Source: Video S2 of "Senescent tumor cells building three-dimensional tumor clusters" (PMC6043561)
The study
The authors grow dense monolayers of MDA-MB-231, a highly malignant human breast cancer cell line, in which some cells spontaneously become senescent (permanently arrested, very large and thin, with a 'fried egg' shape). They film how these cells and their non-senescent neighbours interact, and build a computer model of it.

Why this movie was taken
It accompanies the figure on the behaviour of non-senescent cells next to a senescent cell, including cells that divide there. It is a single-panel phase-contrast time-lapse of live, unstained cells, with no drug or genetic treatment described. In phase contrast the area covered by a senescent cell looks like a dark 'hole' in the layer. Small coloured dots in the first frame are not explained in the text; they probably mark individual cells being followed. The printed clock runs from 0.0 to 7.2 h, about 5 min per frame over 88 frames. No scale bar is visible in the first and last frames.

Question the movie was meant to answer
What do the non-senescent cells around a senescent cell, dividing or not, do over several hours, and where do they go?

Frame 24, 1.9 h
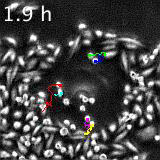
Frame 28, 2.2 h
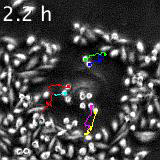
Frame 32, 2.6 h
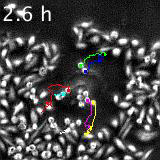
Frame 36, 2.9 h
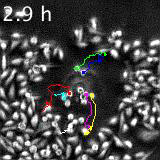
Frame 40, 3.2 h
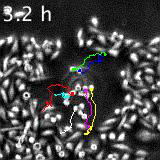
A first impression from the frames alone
Cells cross the senescent territory only while compact, and do not respread there for hours. Seen: the cells that cross to the nucleus are round or only slightly lengthened, while elongated spindles stop or lie along the rim. The upper sisters are still compact more than 4 h after division, and the cluster members stay round to 7.2 h. Established: adherent cells normally respread soon after mitosis. Inference: the senescent surface may offer too little adhesion for spreading while still allowing transport, so only weakly adherent cells pass. The notes say rounding is not sufficient; the frames also suggest it is close to necessary. Dying or unhealthy travellers would also stay round.

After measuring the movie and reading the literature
Cells stay round on a giant senescent cell
In one movie, all seven marked cancer cells that rode across a giant senescent neighbour looked compact, and none was seen to flatten there, as expected if that surface is hard to spread on, an explanation the source paper already offers.

No adhesion, viability or replating test can be run on these files, so the cause below is untested; what follows first is what is seen.

Around one giant senescent MDA-MB-231 cell, most neighbours are spindles crowding the edge, while some cells travel over its body to the nucleus. All seven of the seven colour-marked travellers look compact while crossing. In frames 1-30, isolated unmarked objects inside have a median aspect ratio of 1.12 against 1.50 in the layer; 7 of 127 detections against 41% of 1883 exceed 1.6, and the seven sit at one spot beside the nucleus. These are repeated detections of few cells. In frames 58-88 the measurement fails to separate inside from outside, because the packed cluster cannot be split; there roundness is judged by eye.

Persistence rests on small numbers. One pair of sisters stays compact for about 4.4 h. In Video S1, about three round cells near a senescent nucleus show no growth in area over 8.6 h, though crossing was not seen there and the culture may be the same. The S2 cluster contracts at about frame 67 and widens partly after frame 82, without flattening.

One lone cell appears apart from the cluster at frame 63 and reaches the rim by frame 67, so traffic is probably not strictly inward. It did not visibly flatten there before its identity was lost, which does not help the adhesion reading.

The best explanation is that the top of the senescent cell is a poor surface to spread on. In the supplement, a spread cell halts at the edge, another moves along it, and one pair on the body stays round to 2.3 h while one unmarked cell on the dish goes from round to elongated within about an hour. But round clumps also persist over the ordinary layer, so the property may belong to the top of any cell; cohesion probably adds to it, and cell death is not excluded. Necessity of rounding is an association in one territory.

The source paper already says that neighbours do not step onto the surface, that it is less adhesive than the dish, and that transport starts when a dividing cell loses its hold; its model encodes this. Loss of spreading in mitosis is also known. What is left is a duration without flattening, a shape measurement and one apparent outward cell: a modest addition to an explanation the authors already give.

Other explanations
1) Any cell top is a poor substrate, nothing senescence-specific. For: round clumps over the monolayer in S1 and S2. Against: clumps not tracked cell by cell. About 0.6; a generic form of the best explanation, so the two overlap.
2) Cell-cell cohesion keeps cluster members round. For: footprint falls about a third around frames 66-70. Against: lone cells and pairs are round while crossing; footprint partly rises again in frames 82-88. About 0.4 as contributor, 0.1 alone.
3) Dying or unhealthy cells. For: no viability marker; the S1 cells do little for 8.6 h; the leaver stays compact at the rim. Against: the one S3 pair has intact outlines and visible nuclei; no lysis seen. About 0.15; untested.
4) Early engulfment, known in drug-treated senescent MCF-7 (PMC9632905). For: round cells near the nucleus. Against: one cell apparently leaves at frames 63-67 and the cluster slides as a body in frames 82-88. About 0.05.
5) Too little time to respread. For: the only respreading time on the dish comes from one inferred cell in S3, and the sister pair sat compact at the rim for over 1 h before crossing. Against: 4.4 h and 8.6 h are long. About 0.1.
6) Thin lamellae invisible at 160 px. For: low resolution. Against: none seen on the pair in the sharper Fig S3. About 0.1.

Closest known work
Nearest: PMC6043561 (source; opened). Same phenomenon, same compact-only rule, same adhesive explanation. Left as new: shape numbers (7 of 127 against 41% elongated detections), a duration without flattening (2 cells 4.4 h, about 3 cells 8.6 h), and one apparent outward cell.
PMC10104879 (opened passages): mitotic cells reinforce matrix adhesion poorly, which prevents spreading, and adhere more strongly to neighbours. Differs: mitosis itself, no senescent substrate, not hours afterwards.
PMC9632905 (opened passages): senescent MCF-7 cells overtop and engulf neighbours. Differs: drug-induced, cells internalised.
PMC5505699 (not opened; abstract opening): mitotic rounding permits entosis. PMC10165398 (not opened; abstract opening): partial adhesion loss rounds interphase cells.
From memory, not tested: older work on non-adhesive upper cell surfaces and rearward carriage of particles; searches did not retrieve it.

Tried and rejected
First segmentation was contaminated by tracks and touching cells; replaced. Frames 58-88 aspect ratios do not separate inside from outside because the packed cluster is cut into pieces; not used for the claim. The outward cell as a respreading control: it stays compact and identity is lost after about frame 75, no support. Lower-left round group (frames 29-48) later replaced by elongated shapes, identities not followable. Fig S4 sister: elongated-looking at 1.5 h, compact at 2.3 h, not a clean control. Repeated or frozen frames: none, frame differences 22-27 throughout.

